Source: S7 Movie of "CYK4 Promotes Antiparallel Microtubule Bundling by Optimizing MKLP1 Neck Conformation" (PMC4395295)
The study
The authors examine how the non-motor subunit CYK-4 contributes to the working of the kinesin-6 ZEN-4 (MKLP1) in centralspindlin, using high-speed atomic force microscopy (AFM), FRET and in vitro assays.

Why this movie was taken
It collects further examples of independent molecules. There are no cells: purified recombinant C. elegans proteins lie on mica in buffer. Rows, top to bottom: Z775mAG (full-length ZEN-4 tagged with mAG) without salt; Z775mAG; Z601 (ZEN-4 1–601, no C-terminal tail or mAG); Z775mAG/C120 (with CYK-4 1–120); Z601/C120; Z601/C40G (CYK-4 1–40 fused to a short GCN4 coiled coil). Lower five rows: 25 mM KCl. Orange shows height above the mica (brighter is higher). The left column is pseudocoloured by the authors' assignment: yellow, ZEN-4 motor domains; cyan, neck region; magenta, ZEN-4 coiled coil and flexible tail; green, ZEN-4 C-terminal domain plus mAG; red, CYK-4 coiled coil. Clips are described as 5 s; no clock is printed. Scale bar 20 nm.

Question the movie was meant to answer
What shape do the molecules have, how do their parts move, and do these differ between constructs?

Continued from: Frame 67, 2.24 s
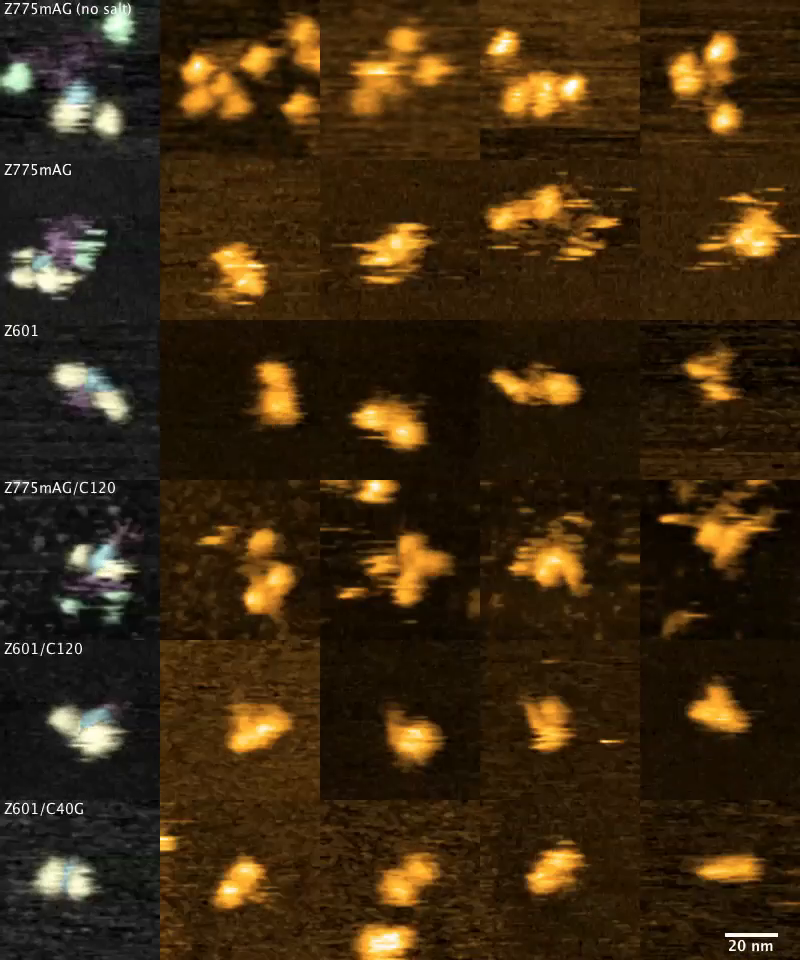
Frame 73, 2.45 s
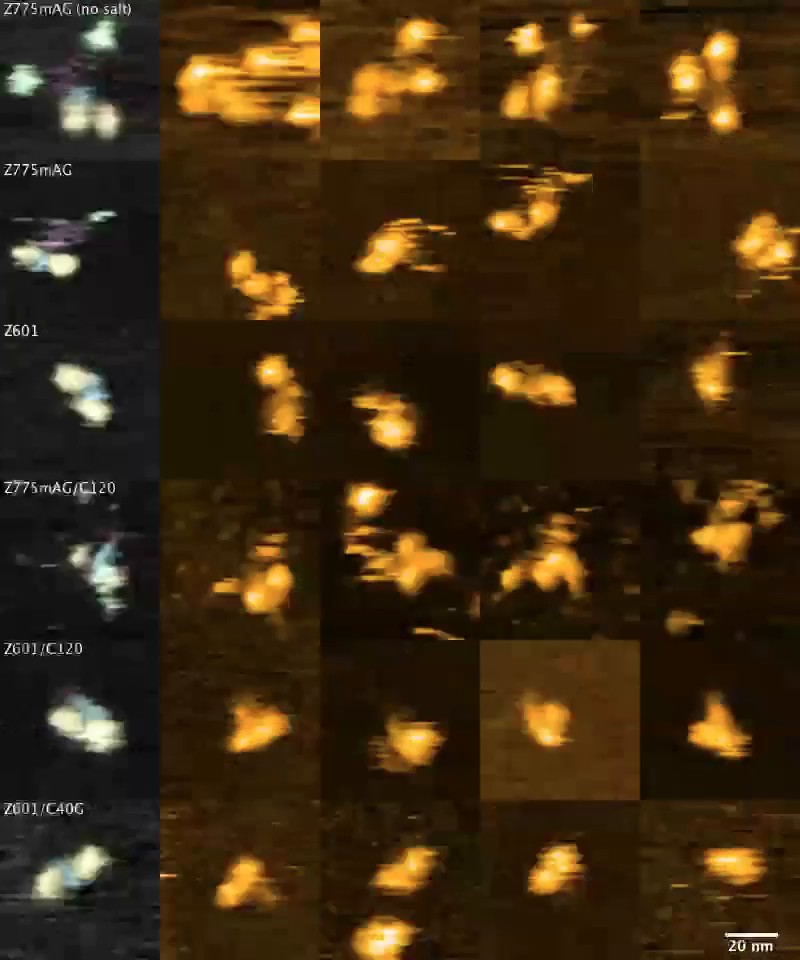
The Z601/C40G neck still lets the motor domains spread. The assigned pair, side by side at 2.24 s, is diagonal with the neck exposed between its motors by 2.45 s, roughly 18 nm apart by the scale bar and wider than the assigned CYK-4-free Z601 pair now. My earlier remark that no wide opening occurs with CYK-4 therefore covered only its own interval. The other Z601/C40G and Z601/C120 complexes mostly stay compact, so the bias remains a tendency.

Without CYK-4, the pinned Z601 dimer that had parted is a single body at 2.35 s and already parting again, with its roaming motor streaked, by 2.45 s. A neighbour lengthens until a bridge, probably the neck, shows between its motors, and the dimer that had been close-paired since the start reaches about 35 nm at 2.38 s. In salt the assigned full-length motors draw together, then line up around the neck. Without salt, the assigned motors themselves draw in from about 16 to 11 nm by 2.45 s, and another molecule's globules leave a row and resettle beyond its motor domains, again showing reversible mica contacts.

In Z775mAG/C120, the separated globule breaks into streaks while two lobes remain in the main body. It was therefore probably a tethered C-terminal/mAG domain, not a motor. Beside another, forked Z775mAG/C120 a globule newly settles, perhaps its mAG. Faint tails and coiled coils are harder to judge in this softer frame.

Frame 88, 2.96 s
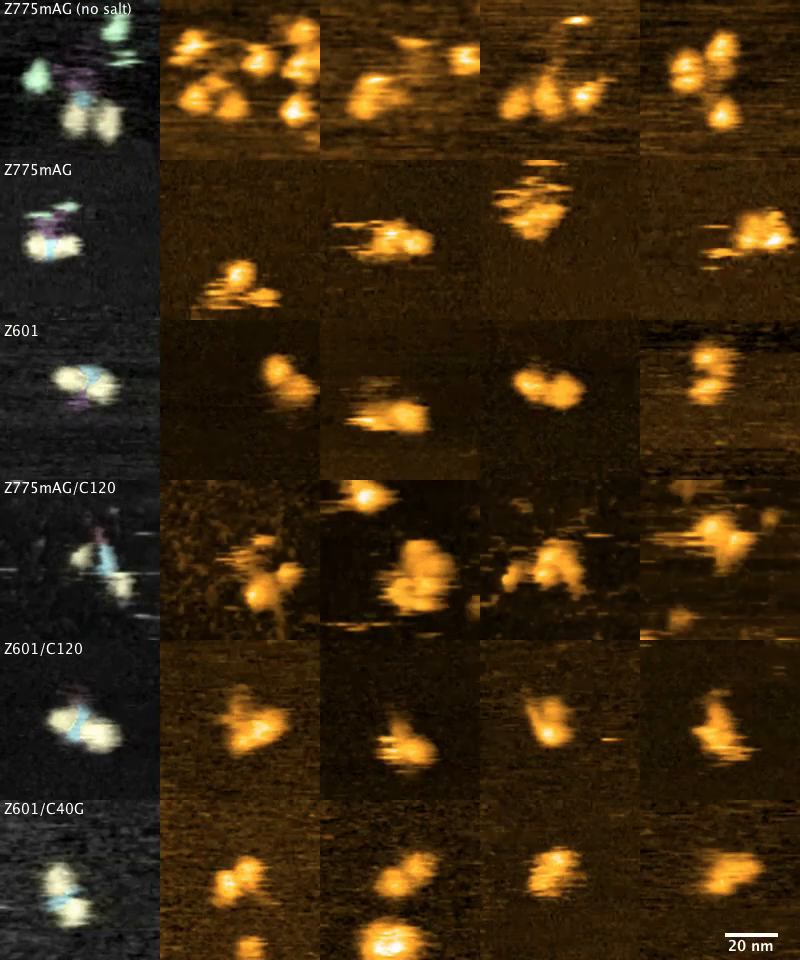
CYK-4 binding does not stop the long ZEN-4 neck from holding the motor domains apart. In the assigned Z775mAG/C120, the neck again shows as the straight rod seen in many earlier scans, with the CYK-4 coiled coil at the same end as at the start and, by 2.96 s, motor domains roughly 19 nm apart on either side. This weakens my compactness bias: CYK-4 may order the neck rather than simply draw the motors together. The assigned Z601/C40G pair also closes, then turns until its motors are stacked with the neck between them.

Without CYK-4, the assigned Z601 closes, extends at 2.86 s and draws in again, the coiled coil emerging opposite the neck. In another dimer, one motor domain rides higher at 2.79–2.86 s, probably lying over part of its own neck or coiled coil, before settling back against its partner. A long compact Z601 now resolves into two lobes.

Without salt, one molecule's globule resettles beside its motor domains, while the assigned motors barely move.

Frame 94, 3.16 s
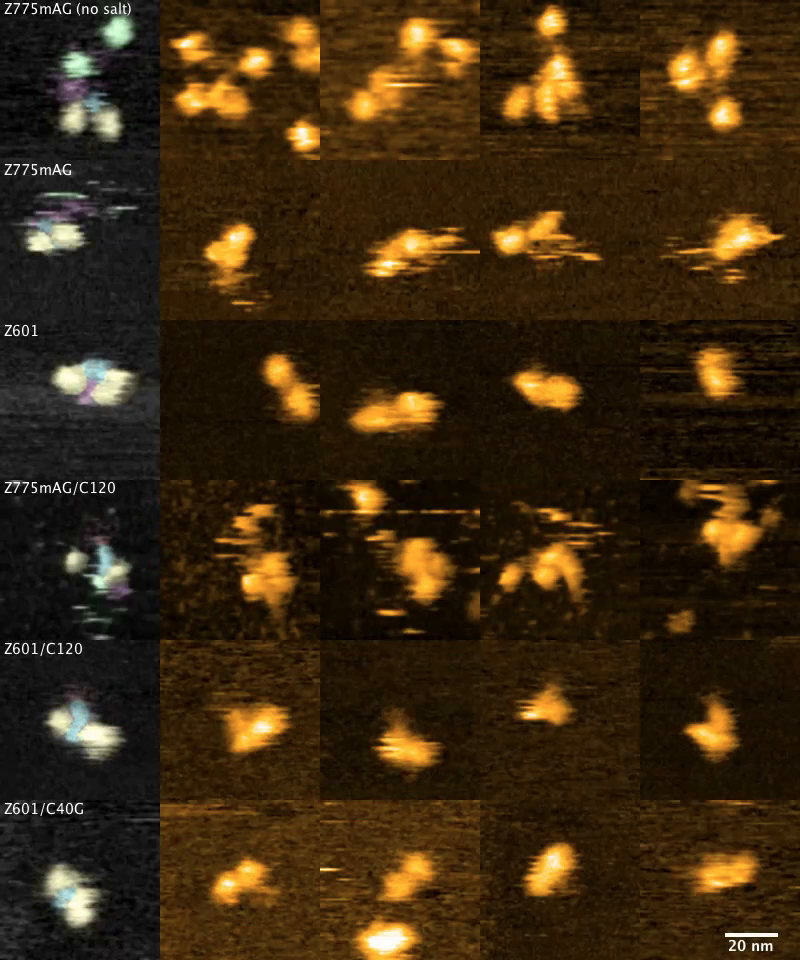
CYK-4-bound ZEN-4 again looks ordered along its neck rather than simply drawn shut. In the assigned Z775mAG/C120, the neck remains a recognisable rod with a motor domain on either side, still roughly 16 nm apart. The CYK-4 coiled coil stays at one end while the ZEN-4 tail and mAG streak toward the other, a polarity that fits CYK-4 capping one end of the neck. The assigned Z601/C120 keeps its motors in place as more of its neck shows, with CYK-4 on the same side. The Z601/C40G pairs mostly just turn.

Without CYK-4, Z601 rearranges more: one dimer stretches into a dumbbell by 3.06 s, then collapses into a single body by 3.16 s. The assigned molecule passes through a straight line before its neck and coiled coil emerge on opposite sides of the motors.

Without salt, one assigned mAG globule resettles near the neck and the other resolves from streaks, while the motors barely move, again showing the tail's slack.

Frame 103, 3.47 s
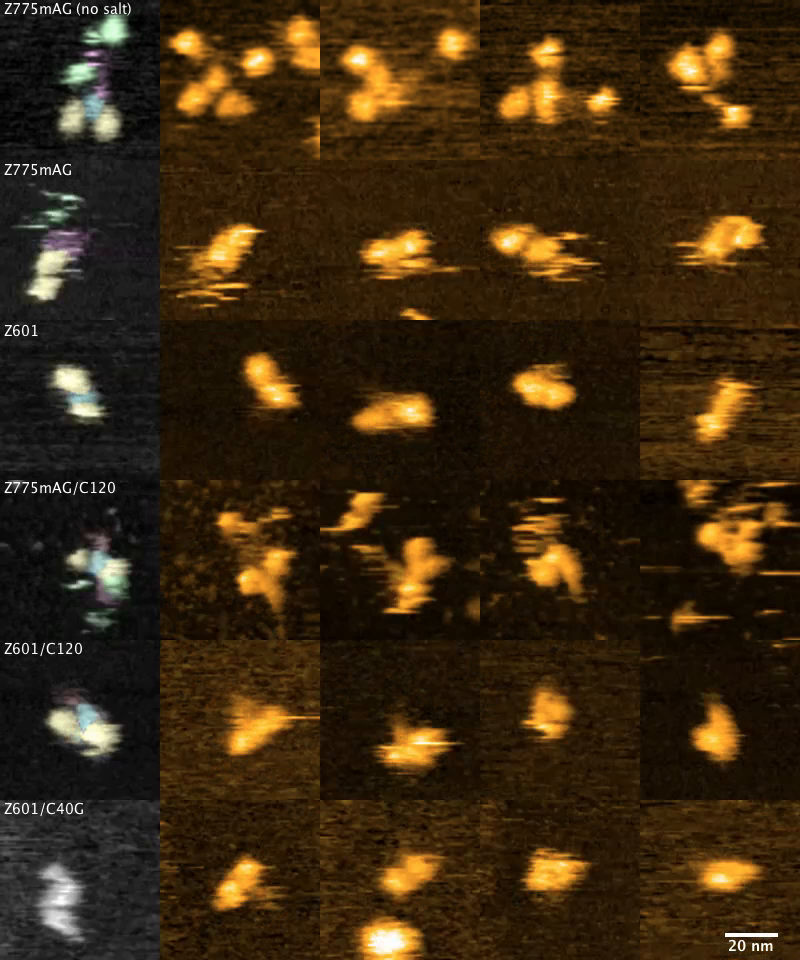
The C-terminal/mAG domain of CYK-4-bound ZEN-4 roams while the neck keeps its order. In the assigned Z775mAG/C120, one mAG sits between the motor domains at 3.27 s and lies over one motor by 3.47 s, yet the neck still lies between the motors and the CYK-4 coiled coil stays at the same end. This supports CYK-4 ordering the neck but not the tail. The assigned Z601/C120 also keeps its motors and CYK-4 side, whereas one Z601/C40G stretches into a bent chain; the authors leave it unassigned here.

Without CYK-4, Z601 reorients more. The assigned motors pass through a line at 3.27 s, tilt into a diagonal by 3.37 s and draw together. A single-bodied dimer elongates and swings onto a new diagonal.

Without salt, an assigned mAG globule swings across the tail and settles nearer the stationary motors. In another molecule, a thin strand, probably tail or neck, links a distant globule to the rest, showing it remains tethered.

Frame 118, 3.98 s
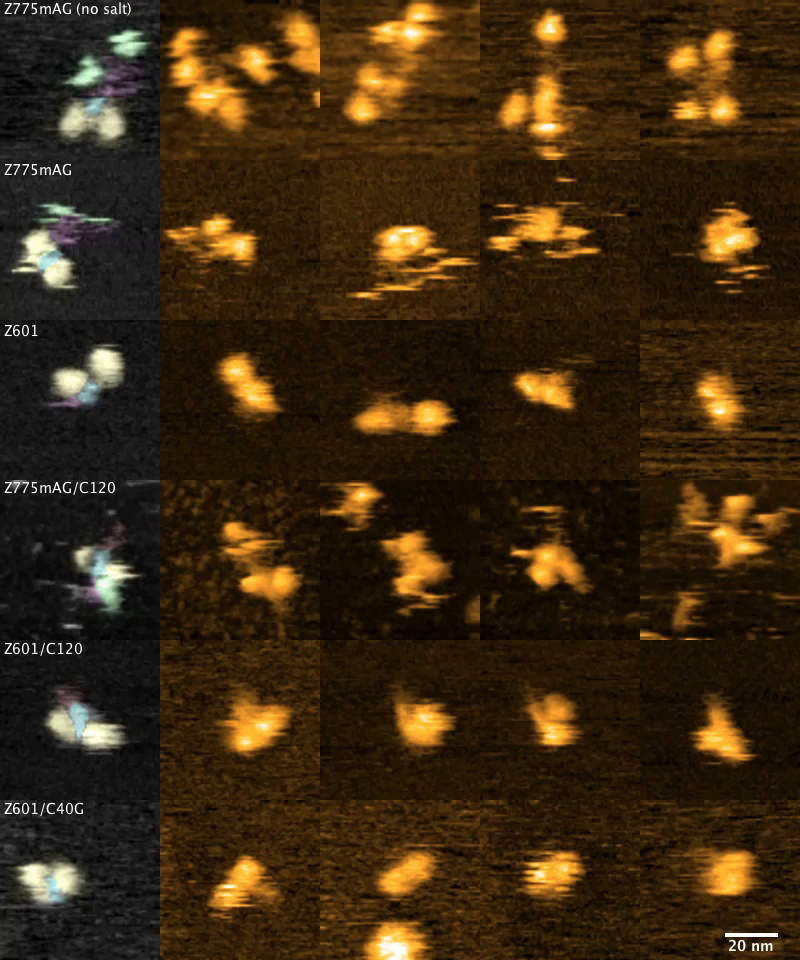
CYK-4-bound ZEN-4 keeps its neck's direction while the motor domains shift around it. In the assigned Z601/C120, the neck stays wedged between the motors and points toward the CYK-4 coiled coil throughout. Z775mAG/C120 keeps CYK-4 and the ZEN-4 tail at opposite ends while its mAG slides off one motor. This supports neck ordering, but Z601/C40G still reshapes: its bent chain condenses to an oval by 3.81 s, extends at 3.88 s, then shows motors flanking the neck at 3.98 s, so that extension was reversible.

Without CYK-4, the assigned Z601 motors align by 3.81 s, then fold into a V, with neck and coiled coil emerging opposite the opening. Another Z601 narrows to a dumbbell at 3.88 s and draws together again. In salt, the assigned full-length motors likewise go from stacked to side by side to diagonal.

Without salt, one molecule resolves into four globules, as expected for two motors plus two C-terminal/mAG domains, though which is which is unclear.

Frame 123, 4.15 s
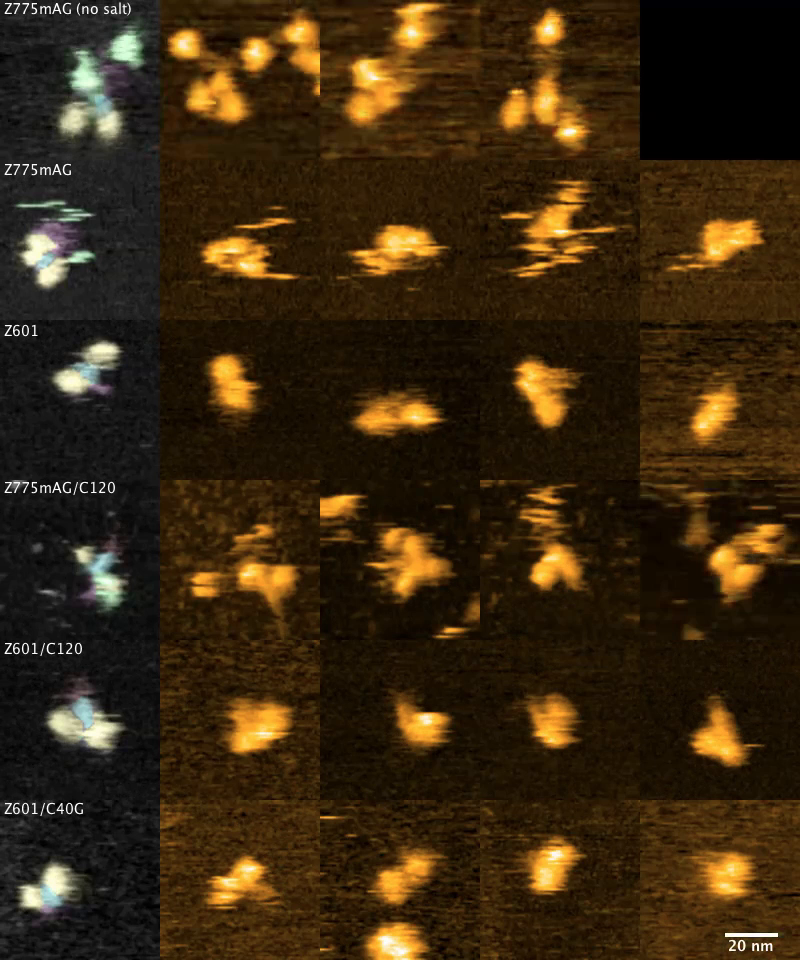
The Z601 dimer reorients as a whole as well as flexing at its neck. One two-lobed dimer goes from one diagonal to nearly the opposite one by 4.08 s with its motors still touching, and the stretched dumbbell draws together. The assigned Z601 unfolds from its V: the neck now lies between the motors and the coiled coil emerges on the other side. These changes appear between successive scans, so their path is unresolved; the coiled coil may have swung or the dimer rolled.

With CYK-4, the assigned Z601/C120 keeps its neck between the motors and pointing toward CYK-4 as the motors draw together. Z775mAG/C120 likewise keeps CYK-4 and the tail at opposite ends, supporting neck ordering. Z601/C40G remains mobile: its assigned motors become diagonal, and another compact pair resolves into two lobes.

In salt, the assigned full-length molecule's two C-terminal/mAG domains separate, one settling beside a motor, consistent with independent tethering by flexible tails.

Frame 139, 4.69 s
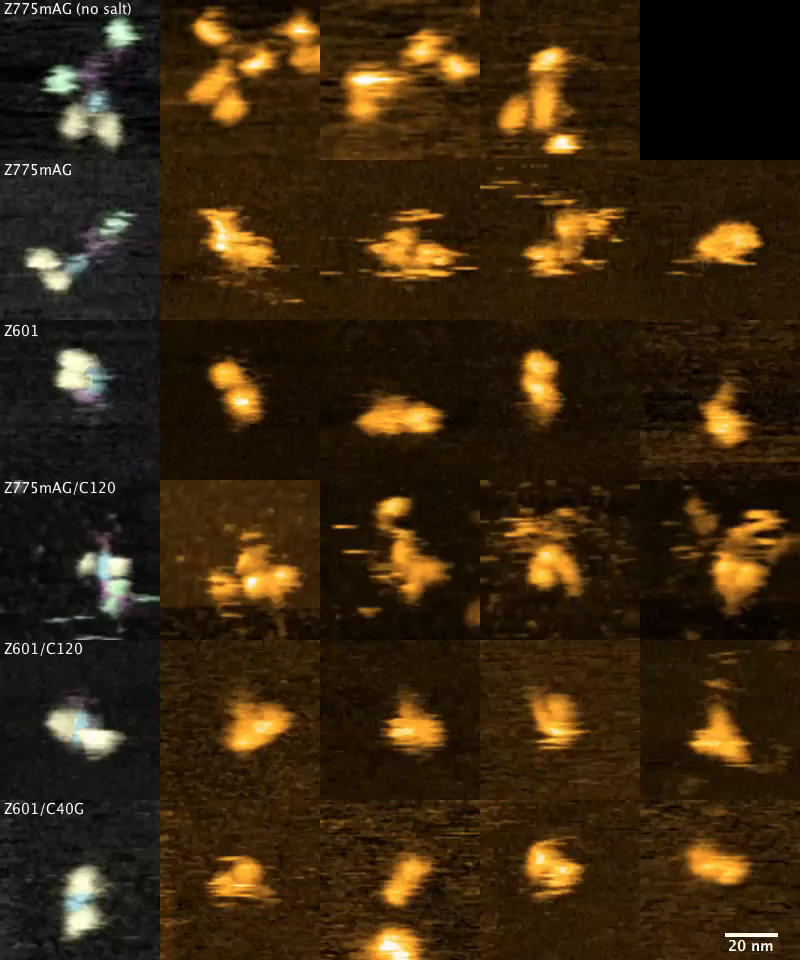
The ZEN-4 neck now shows its two behaviours side by side. Without CYK-4, the motor domains swing around to one side of it. In the assigned Z601, motors that flanked the neck end as a touching pair, with neck and coiled coil emerging together beside them. In salt, the assigned full-length molecule ends extended, with its motors paired and its neck, tail and mAG trailing away.

With CYK-4, the neck mostly stays between the motors. In the assigned Z775mAG/C120 it returns to an upright rod with a motor on each side, CYK-4 at one end and tail plus mAG at the other. Z601/C120 keeps its CYK-4 side, and Z601/C40G turns until its motors are stacked around the neck. CYK-4 therefore probably orders the neck while leaving the motors mobile, although assignments and mica contacts limit certainty.

In another Z775mAG/C120, a bright globule, probably the one that lay nearby in earlier scans, now sits at the end of a strand from the molecule, so it may be its tethered mAG. Without salt, an assigned mAG swings outward while the motors stay put, so the tails remain slack.

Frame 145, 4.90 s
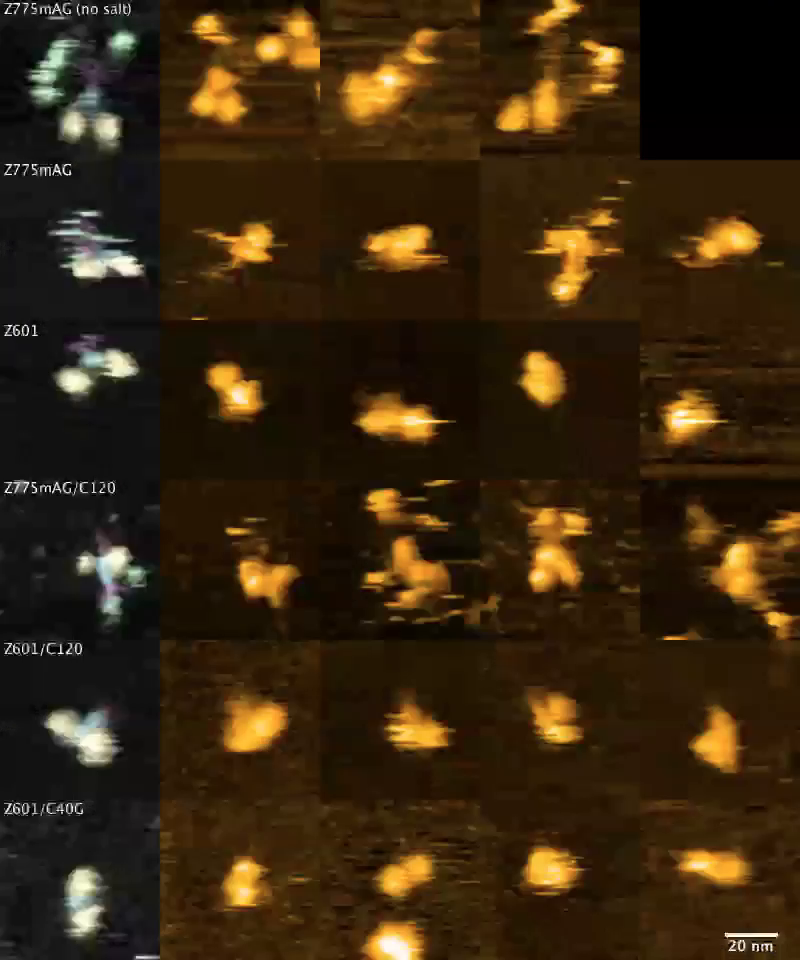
Without CYK-4, the ZEN-4 neck and coiled coil again change sides relative to the motor domains. In the assigned Z601, one motor stays rounded while its partner blurs at 4.80 s. By 4.90 s the two have parted, and the coiled coil emerges on the opposite side. Either it swung across or the whole dimer rolled between scans. Another Z601 draws into one compact body. In salt, the extended full-length molecule gathers in by 4.80 s, and its tail and mAG then streak beside the motors, so its extension was reversible.

With CYK-4, the neck keeps its place between the motors. In Z775mAG/C120 it tilts, then stands upright again while mAG shifts beside one motor, and Z601/C120 spreads its motors while keeping its CYK-4 side. Z601/C40G blurs at 4.80 s, when the authors leave it unassigned, then returns to motors stacked around the neck. This supports ordering without rigidity.

Without salt, an assigned mAG smears outward while the motors barely move, as expected for a slack tail.

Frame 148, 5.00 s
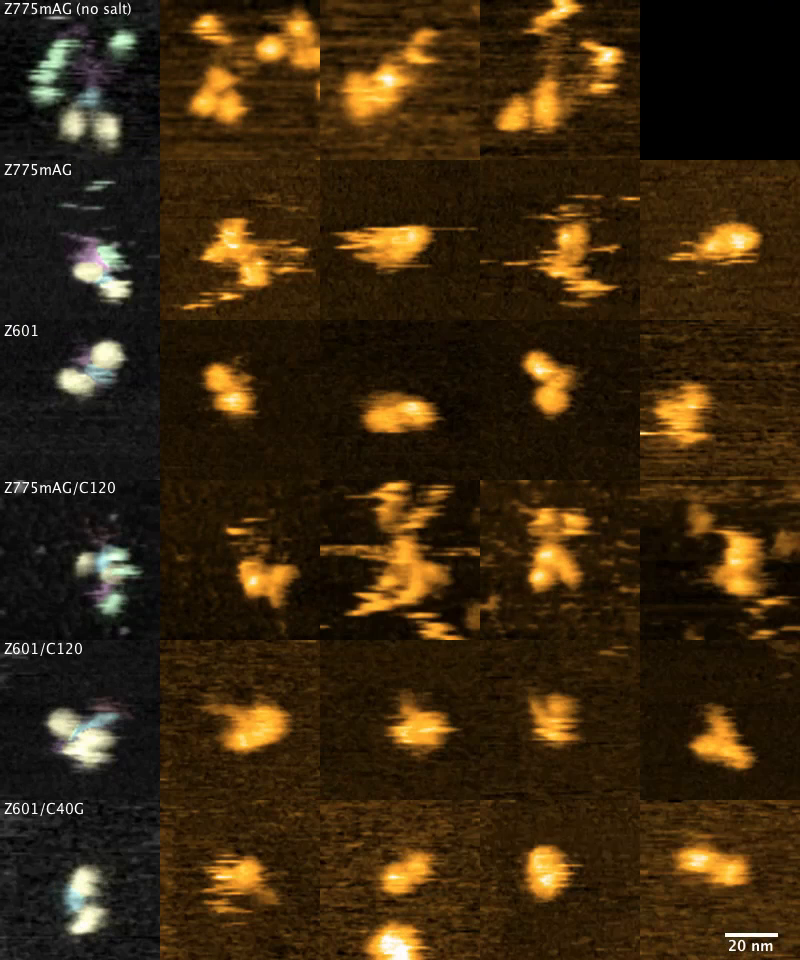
Without CYK-4, the ZEN-4 neck again reopens and changes sides relative to the motor domains. A compact Z601 dimer unfolds into a bent chain with separated lobes by 5.00 s. In the assigned Z601, the motors turn steeper, and the neck now emerges on one side with the coiled coil opposite. These changes appear in a single new scan, so the path taken and any roll of the dimer are unresolved. In salt, the assigned full-length motors become diagonal, with tail and mAG partly gathered beside them.

With CYK-4, the assigned Z601/C120 keeps its neck wedged between the motors, directed toward CYK-4, while the ZEN-4 coiled coil emerges at the other end, further supporting ordering. In the assigned Z601/C40G, however, the neck moves to one side of the stacked motors, so my statement that CYK-4 keeps it between them is only a tendency. Another Z601/C40G blurs, probably because it is loosely held.

Without salt, the molecules look unchanged only because no new scan of them falls within this interval, so their stillness says nothing about how firmly the mica holds them.

